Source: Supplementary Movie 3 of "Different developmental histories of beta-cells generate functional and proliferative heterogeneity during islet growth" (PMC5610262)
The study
The authors follow insulin-producing beta-cells of the zebrafish primary islet through development, using lineage tracing, proliferation markers and calcium imaging to ask how individual cells contribute to islet growth and function.

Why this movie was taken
It is one of a set of live confocal recordings of dissected islets from animals of different ages. This one is most likely from a 35 days post-fertilization animal (inferred from the order in which the text cites the movies; no age is printed). The fish is Tg(ins:GCaMP6s);Tg(ins:mKO2-nls): beta-cell nuclei are red/orange (mKO2), and the calcium sensor GCaMP6s is green, brighter when calcium rises. The islet is held in a fibrin gel, starting in 5 mM glucose (basal); glucose is then raised to 10 and 20 mM, and finally 30 mM KCl is added to depolarise the cells, without changing the solution. The printed label names the current condition. Single panel; islets were oriented along the anterior-posterior axis, but which end is which is not marked. Frame interval not stated. Scale bar 10 µm.

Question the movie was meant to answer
How does calcium in individual beta-cells behave under each condition, and does this depend on where the cell lies in the islet?

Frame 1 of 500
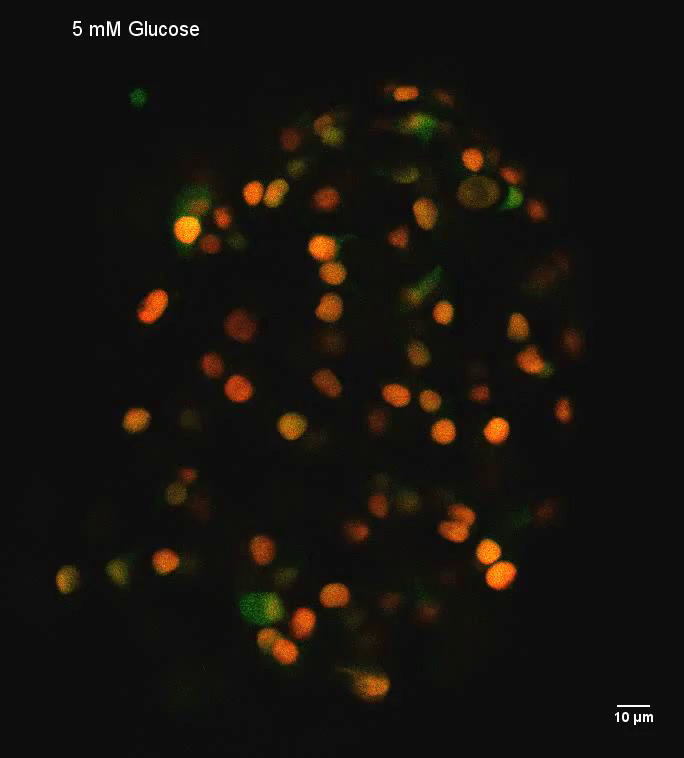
This is a primary islet dissected from a probably juvenile zebrafish, with several dozen beta-cell nuclei marked by mKO2 in the optical section. The dark spaces between them presumably hold beta-cell cytoplasm too low in calcium to light GCaMP6s, along with unlabelled endocrine cells, vessels and nerves. One body near the margin differs: an oval about 13 by 9 µm, larger than any nucleus here and filled with dim, diffuse mKO2. This could be a beta-cell rounded up in mitosis, since a nuclear reporter spreads through the cell once the envelope breaks down; two overlapping dim nuclei are the alternative.

From work in other beta-cells, glucose metabolism raises the ATP/ADP ratio, which closes K-ATP channels, depolarises the membrane and opens the voltage-gated channels whose calcium triggers insulin exocytosis; zebrafish beta-cells have K-ATP channels much like those of mammals (PMC5367309). The glucose steps test the whole chain; KCl depolarises the membrane directly, so a cell that answers only KCl has working calcium entry and sensor but is limited somewhere upstream.

At 5 mM glucose the islet is largely quiet: most nuclei lack a visible GCaMP6s-bright cell body around them. A handful of cells stand out, several near the islet margin and one elongated cell in the interior, their cytoplasm filled with sensor signal. These may have raised basal calcium, be caught mid-transient, or simply express more sensor; a single frame cannot distinguish these. Nor does silence yet show that a cell is unresponsive, so any link between position and activity remains open until glucose rises.

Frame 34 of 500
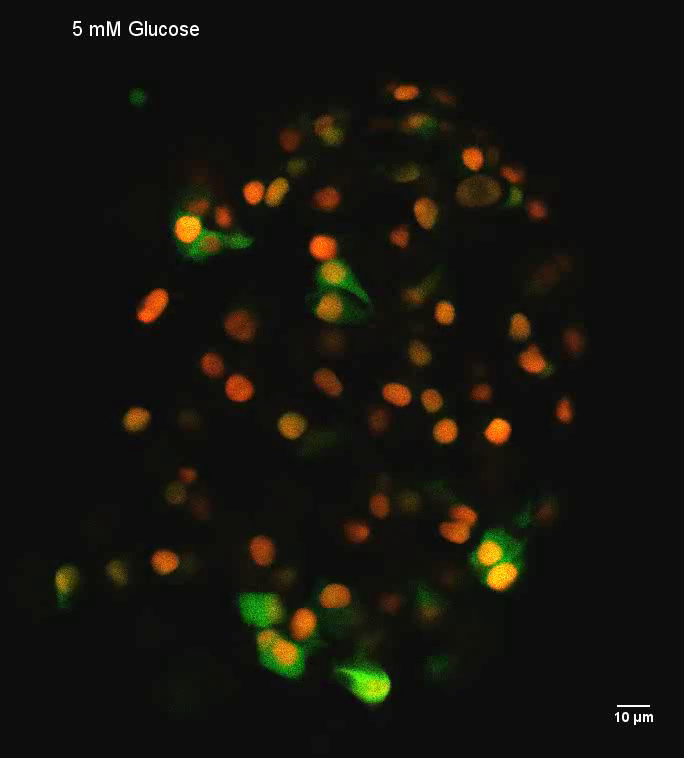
Individual beta-cells become active while the bath is still labelled 5 mM glucose, and by the end one half of the islet fires almost as a unit. The tapered cell at the margin and its rounded neighbour rise first, independently: each dims and rises again, pointing to transients rather than simply high sensor expression, a possibility left open earlier. Two adjoining interior cells then rise together and a marginal pair brightens.

Over the last three or so frames the tapered cell, its rounded neighbour, several cells touching that neighbour and the marginal pair some 70 µm away all surge together. A cell on the far flank, more than 120 µm from them, switches on in the same few frames. Gap-junction coupling could recruit the neighbours, but near-simultaneous onsets so far apart need a fast path through cells outside this plane, or a shared input such as a residual nerve or diffusible signal. No travelling front is resolved, and most beta-cells stay quiet. Meanwhile, the elongated interior cell dims, so activity is not increasing everywhere.

The active cells are probably more excitable, though recovery from dissection or laser exposure could contribute. They lie at both margin and interior, so position alone does not predict basal activity here.

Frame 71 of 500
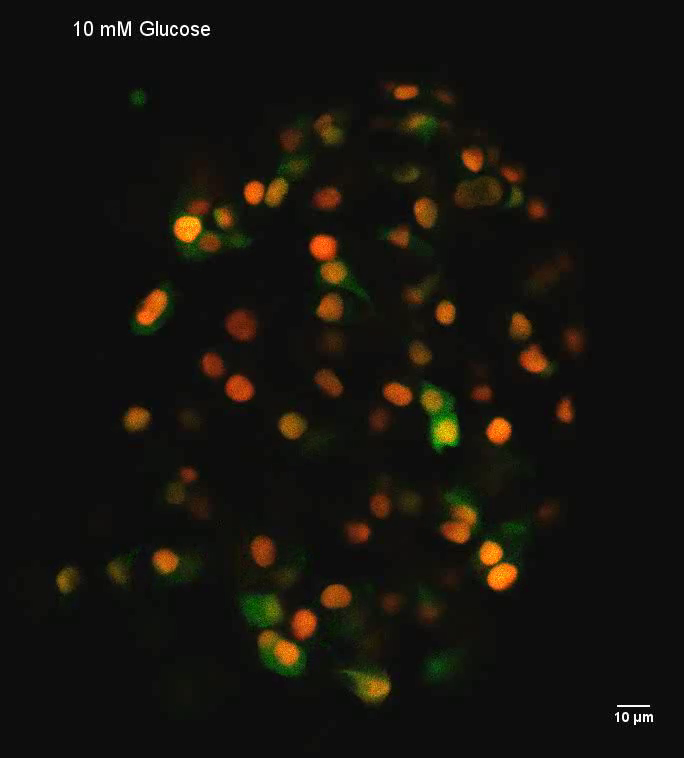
The tapered cell's half of the islet pulses in step, and the change to 10 mM glucose falls in the middle of that rhythm rather than starting it. Calcium in the tapered cell, its rounded neighbour, the cells touching that neighbour and the marginal pair surges three more times, about 8 to 10 frames apart, within about two frames across roughly 70 µm, and sags between surges. The first surge is still under 5 mM. In adult zebrafish islets, beta-cell transients were found to be poorly coupled (PMC6546968), so this coordination is notable; gap junctions, shared neural or paracrine input, or a common metabolic rhythm could drive it. By the end these cells dim together.

After the label changes, new cells join a few at a time: an elongated marginal cell, a pair just inside the marginal pair, which enters the third surge, and then two adjoining interior cells, which stay bright. Different delays in glucose metabolism and K-ATP closure could explain the staggering, as could gradual glucose entry through the gel. The row extending from the islet brightens outermost first and then inward, but it began in 5 mM, so glucose did not start it. Most cells remain silent.

Meanwhile, the large, dim mKO2-filled body lengthens to nearly 16 µm and its middle begins to narrow, which favours a cell in mitosis starting to divide.

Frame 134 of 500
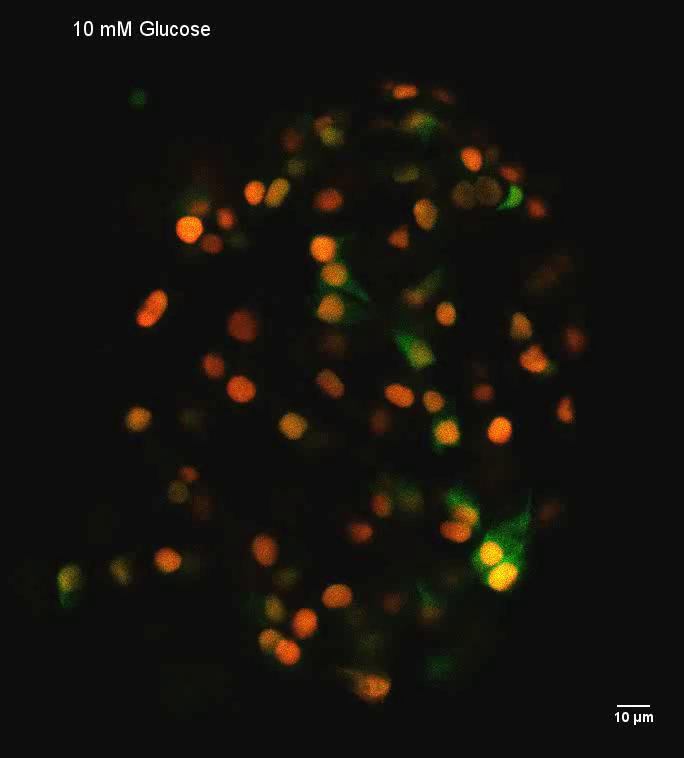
At 10 mM glucose the beta-cells fire in temporary groups, and recruitment is not cumulative. Early on, a pulse recruits separated places within about two frames: the interior trio, whose third cell now joins, the rounded cell and its touching neighbours, the interior group beside the marginal pair, and a cell on the far flank. A weaker pulse some 15 frames later lifts the trio and the rounded cell again. A second interior pair rises and falls over much the same period. Shared timing over more than 100 µm is beyond direct contact, so coupling through unseen cells or a common input is likely; yet many beta-cells sit out each pulse and no front is visible.

Falling signal afterwards means calcium removal outpaces entry, probably as cells repolarise and pumps return calcium to stores or export it. Few cells remain bright when a small cell at the margin opposite the tapered cell lights, followed by the two touching marginal cells together and one reactivated member of the trio. So 10 mM has not locked these cells into a plateau, and activity still appears at both margin and interior.

The large mKO2-filled body near the margin meanwhile pinches in two. Its waist narrows from about 8 to 6 µm while its total mKO2 stays nearly constant, so one body is being split rather than a second nucleus drifting into the plane. This looks like cytokinesis of a beta-cell, with no calcium rise in it.

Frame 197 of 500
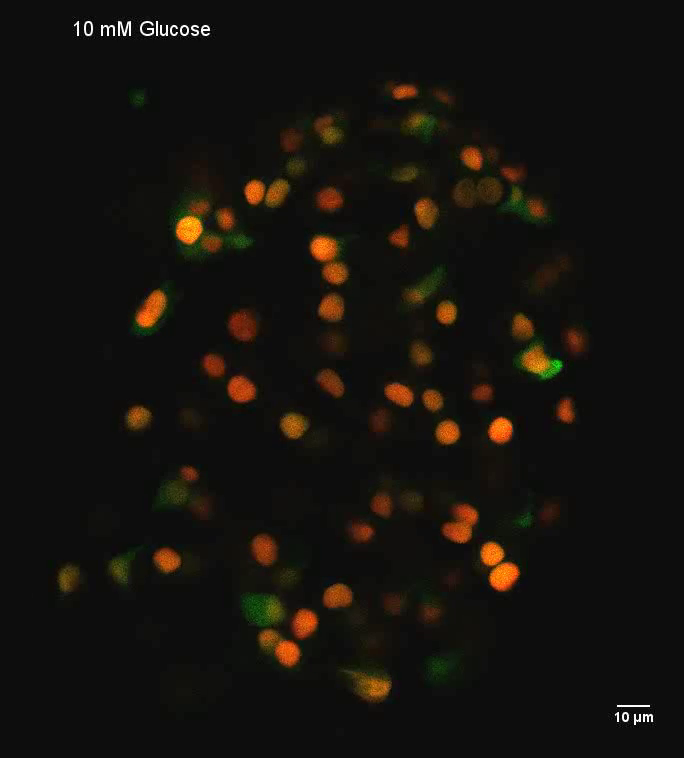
With glucose still labelled 10 mM, the islet hands activity from one set of beta-cells to another. The two touching marginal cells and their inner neighbours hold high calcium briefly, then decline together within a short span. The reactivated trio member and two cells of the central column also fall quiet, so few cells are bright mid-interval.

New activity starts on the opposite flank, where a small cluster lights up around the large round nucleus, followed by the elongated cell beside it. The tapered cell fires repeatedly, its strongest rises coming in the second half while the cells touching its rounded neighbour stay almost silent, so its earlier partnership with them has lapsed. Later, a cell on the original flank switches on abruptly, as do the rounded cell and several cells near the extending row, some already dimming by the end.

Near-synchrony within clusters again fits local coupling, but cells far apart also switch on in the same period with no visible wave between them. Probably several burst cycles run side by side, perhaps paced by metabolic oscillations or K⁺-channel feedback. Activity now looks mostly marginal, but one elongated interior cell is active too, and interior cells led earlier, so this snapshot alone does not show a positional rule.

The dividing cell's furrow deepens until two rounded bodies, each about 9 µm across, lie side by side.

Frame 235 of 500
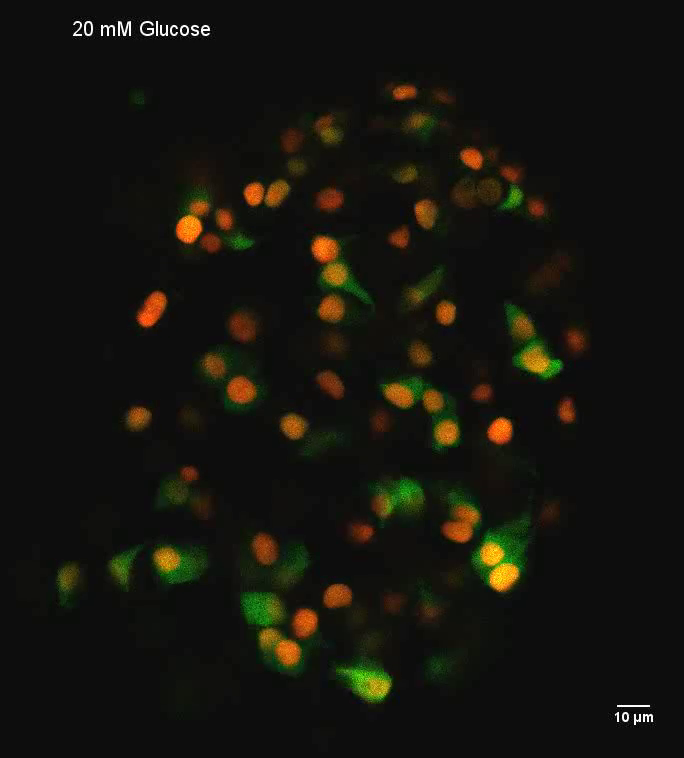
After the step to 20 mM glucose, the islet recruits beta-cells more broadly than at any earlier point in these notes, though after a lag. Few cells change at first. Then an interior pair and two cells of the central column switch on, followed by a pair of touching marginal cells and the innermost cell of the extending row. Late in the interval, several clusters rise almost together: three neighbouring interior cells, two interior groups nearer the marginal pair, and the tapered marginal cell.

More glucose metabolism probably closes more K-ATP channels, bringing less excitable cells to threshold. Once enough neighbours are near threshold, coupling could synchronise them. The late burst is concentrated in one half of the islet, yet silent cells separate its clusters, and I cannot tell whether it spread from the already active marginal pair.

The response is still not uniform: the elongated marginal cell and the cell with the large round nucleus fall quiet. Recruits span margin and interior, so regional differences may matter more than depth.

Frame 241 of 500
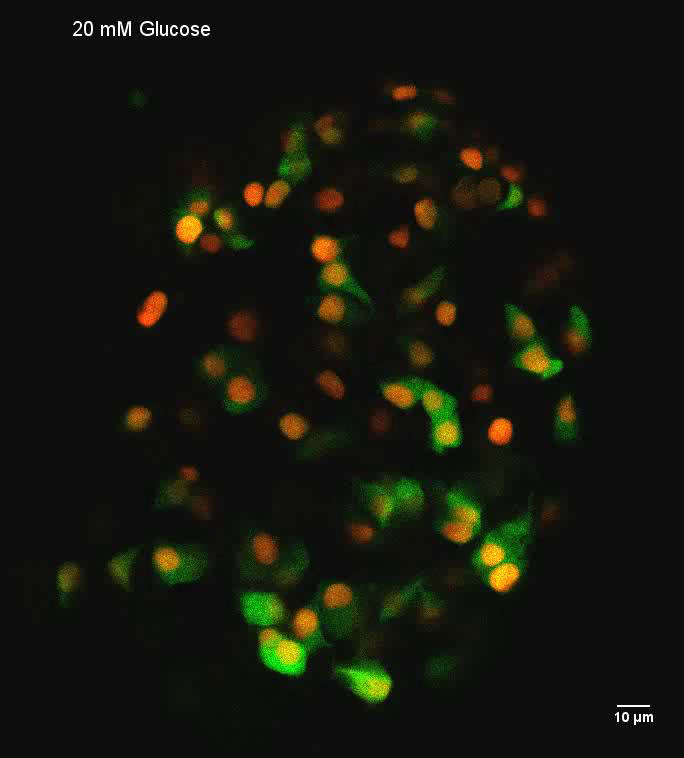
At 20 mM glucose, the islet-wide recruitment continues, and it now reaches the half that the late burst had largely spared. Over a few frames beta-cells switch on in several separate places: two adjoining cells near the end opposite the tapered cell, a small cell in a nearby marginal cluster, and a cell at the margin outside the touching pair, followed slightly later by another along that same margin.

Beside the tapered cell, a touching pair brightens steeply, and weaker calcium rises appear in cells further along within about a frame of it, too close together to tell which leads. Such tight timing suggests that these neighbours share one electrical event, with the size of each rise set by the cell's own channels or sensor level. Near-simultaneous onsets far apart, with quiet cells between, suggest a shared glucose drive, or coupling through cells outside this plane.

The three neighbouring interior cells brighten further, and most other active cells stay bright, so calcium entry is outlasting removal for now. A strongly mKO2-labelled cell beside that trio remains silent, so proximity to responders is not sufficient.

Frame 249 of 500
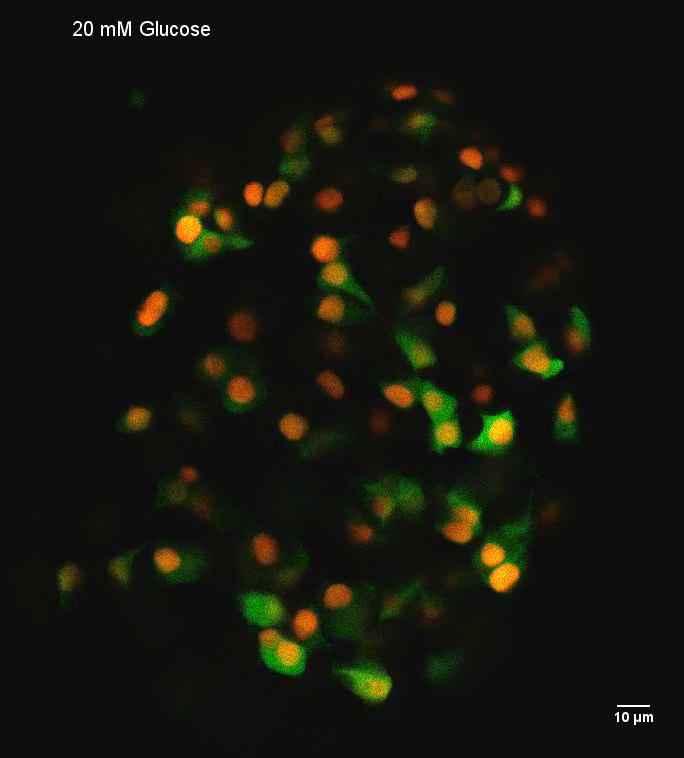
Recruitment at 20 mM glucose is still going on, but the tapered cell's half has passed its peak and is already falling as a group. From about the middle of the interval the tapered cell, its touching neighbours, the marginal pair and the interior groups lose roughly a third to two thirds of their peak signal together, as does one trio member; the other two trio members barely fall. Removal now outpaces entry across that region, probably after a shared repolarisation.

Elsewhere cells are still being recruited. The strongly mKO2-labelled cell beside the interior trio, silent until now, shows a faint rim of GCaMP6s signal and then fills with calcium within a couple of frames. Its earlier silence was therefore a delay, not unresponsiveness. Just before it, a cell adjoining the trio's other end brightens more gradually. On the opposite flank, a cell beside the large round nucleus switches on, and the marginal cell with the elongated nucleus gains a weaker rim.

The abrupt onset suggests a threshold crossing, probably regenerative opening of voltage-gated channels. Coupling to the trio could have helped, but no contact is visible in this plane. Late responders include both margin and interior, which suggests that response latency does not simply follow depth.

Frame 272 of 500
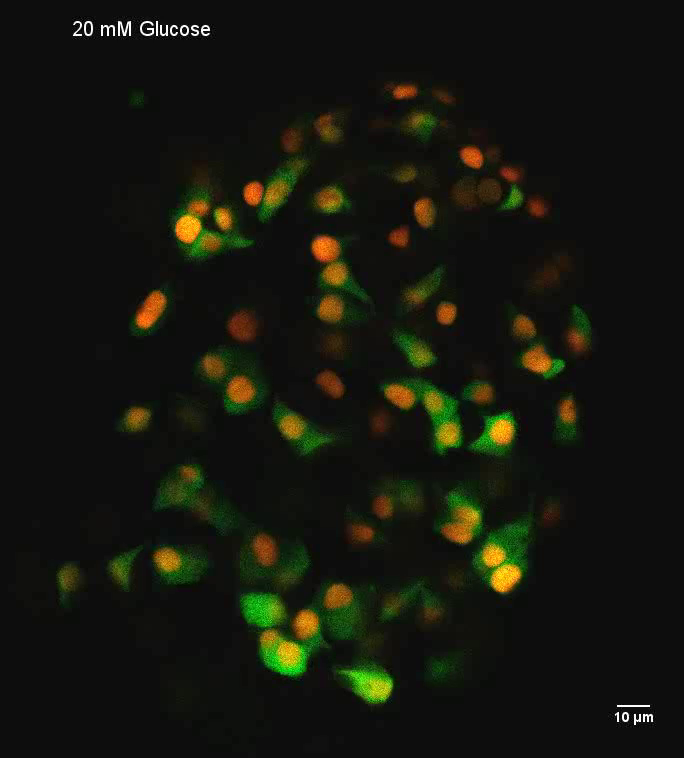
The tapered cell's half of the islet completes a dip and a second, partly synchronised calcium rise at 20 mM glucose, so here the response looks like an oscillation rather than one prolonged peak. The tapered cell, its touching neighbours and the marginal pair dim first. The marginal pair's group and the extending row recover early, a spindle-shaped interior cell then fills abruptly, and finally the tapered cell's group flares along with fainter cells between it and the row. Their combined recovery resembles the earlier broad burst and suggests coupling, or a shared metabolic rhythm, resetting them together. The staggered order traces no continuous front.

Other cells keep different time. The strongly mKO2-labelled cell and two of the trio stay bright throughout, probably because calcium entry balances removal. In the other half, one interior cell switches on early and an elongated one late, while one of the touching marginal cells loses signal. An interior group that fired earlier does not clearly rejoin, so synchrony remains regional, spanning margin and interior.

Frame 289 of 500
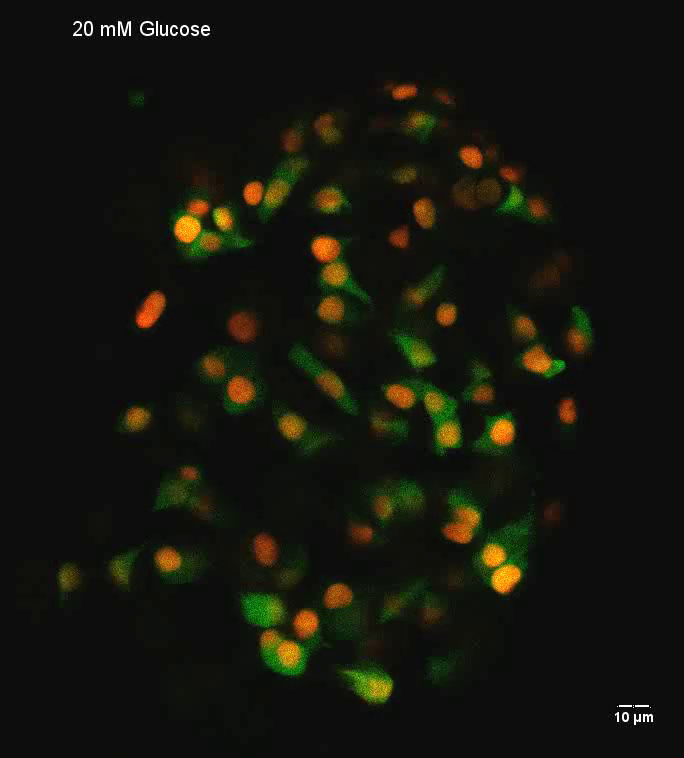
The tapered cell's half of the islet goes into another calcium decline while different beta-cells take over, still at 20 mM glucose. The tapered cell, its touching neighbours and the extending row fade, most clearly near the end of the interval. The strongly mKO2-labelled cell, bright through the last dip, now dims too, so its calcium was held long but not locked. The shared fall probably reflects coupled repolarisation, or a metabolic trough reaching many cells.

Before that fall, a cell beside the interior trio fills first. A narrow cell next to the spindle-shaped interior cell then switches on abruptly along its whole length and stays bright while the spindle-shaped one fades. If these neighbours are coupled, it is too weakly to align them. A nearby interior group also brightens, showing that it can still respond, only late.

At the margin, the cell with the elongated nucleus falls quiet early, while on the opposite flank a cell beside an already active one rises late. That cell had been active in 10 mM and then quiet for much of the 20 mM step, so it is returning rather than being newly recruited. Recruitment and dropout still occur at both depths.

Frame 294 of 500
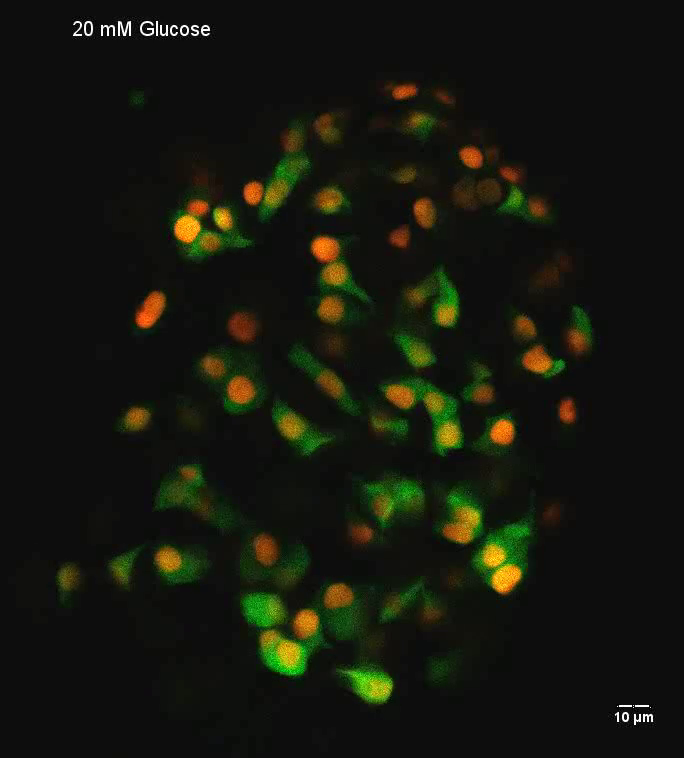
The tapered cell's half of the islet reverses its decline and enters another synchronised calcium rise at 20 mM glucose, which strengthens the case for a repeating oscillation. The spindle-shaped interior cell refills about a frame ahead. The interior groups, the marginal pair, the tapered cell with its neighbours, the trio and fainter cells toward the extending row then rise within about two frames of one another, too close together to rank. The interior group that was late in the previous cycle now takes part on time, so its lag was not fixed.

Such tight timing is consistent with coupling recruiting cells whose K-ATP channels are probably already mostly closed. The interior cell is only just ahead this time, whereas the marginal pair was clearly early last time, so these cycles show no fixed leader.

In the other half, a quiet interior cell fills abruptly, and two adjoining cells there brighten more gradually. Meanwhile, the strongly mKO2-labelled cell keeps dimming beside rising neighbours, so local synchrony still has exceptions.

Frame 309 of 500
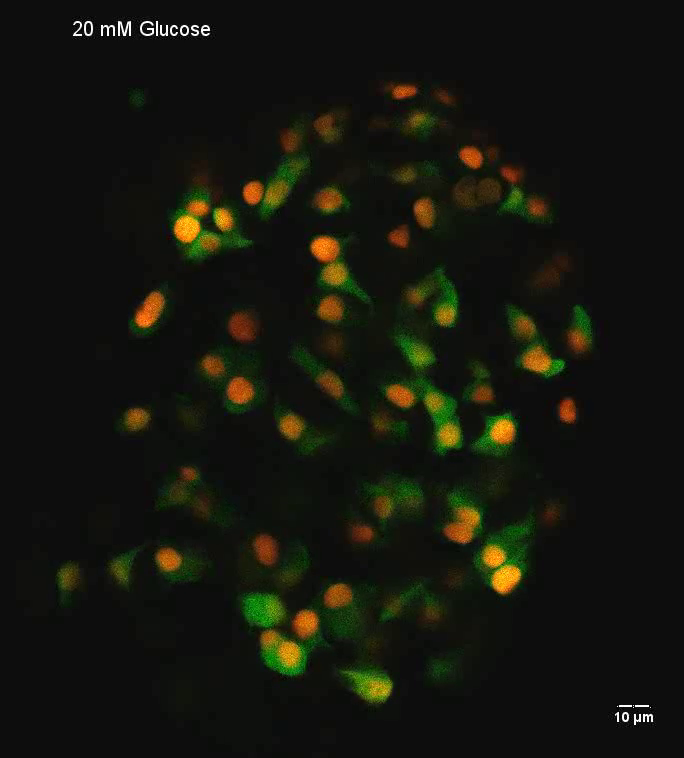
The tapered cell's half of the islet passes its peak and begins another calcium decline at 20 mM glucose, completing a further rise-and-fall. Signal is still high early in the interval; then the spindle-shaped interior cell, the interior group nearest the marginal pair, the tapered cell and the cells at the base of the extending row all fade, most clearly near the end. Calcium removal is again outpacing entry in many cells, probably after a shared repolarisation, but the fall is graded and many keep some signal.

The strongly mKO2-labelled cell does the reverse. After staying dim while its neighbours rose, it refills abruptly in the second half, as one trio member loses signal and the other two stay bright. It can therefore repeat its response, but out of phase with its region, suggesting weak coupling or its own slower rhythm.

At the margin, the cell with the elongated nucleus regains calcium, and two adjoining cells on the opposite flank brighten. Late activity again involves both depths.

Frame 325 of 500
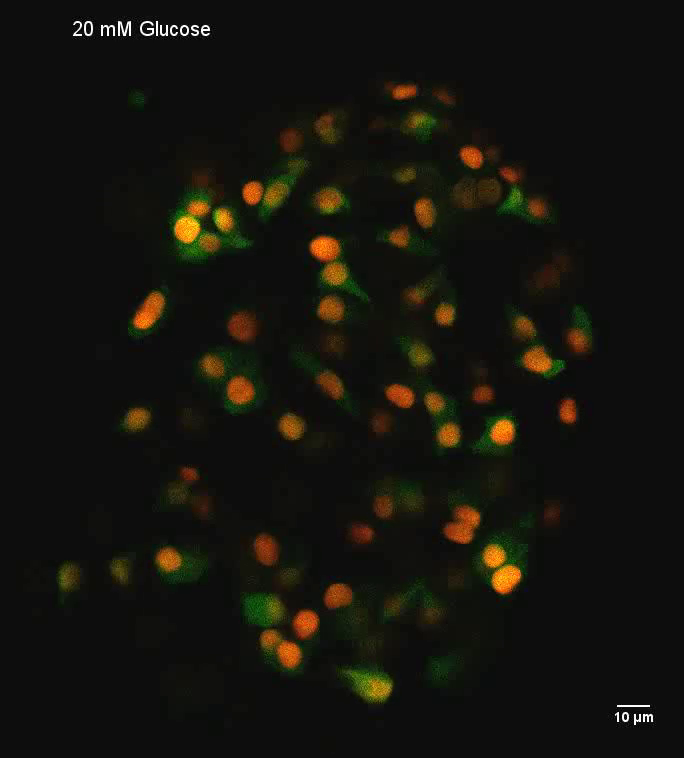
The islet goes deeper into its calcium trough at 20 mM glucose, and the decline now reaches beyond the tapered cell's half. The spindle-shaped cell, the interior groups near the marginal pair and the tapered cell's touching neighbours fade first and gradually; the tapered cell keeps much of its signal. The interior trio holds calcium longer, dimming mainly late, as a curved cell nearer the opposite end goes dark. The steady mKO2 nuclei argue against a focus shift.

Calcium removal is outpacing entry in most of these cells, probably because ATP dips or K⁺ channels activated by calcium repolarise them. The delay between regions again suggests coupled clusters rather than one islet-wide clock.

Against this fall, a previously quiet interior cell fills abruptly midway, then begins to dim. Glucose drive evidently persists, and a cell can fire while the islet quiets. The strongly mKO2-labelled cell weakens only partly, still out of phase, while losses span margin and interior.

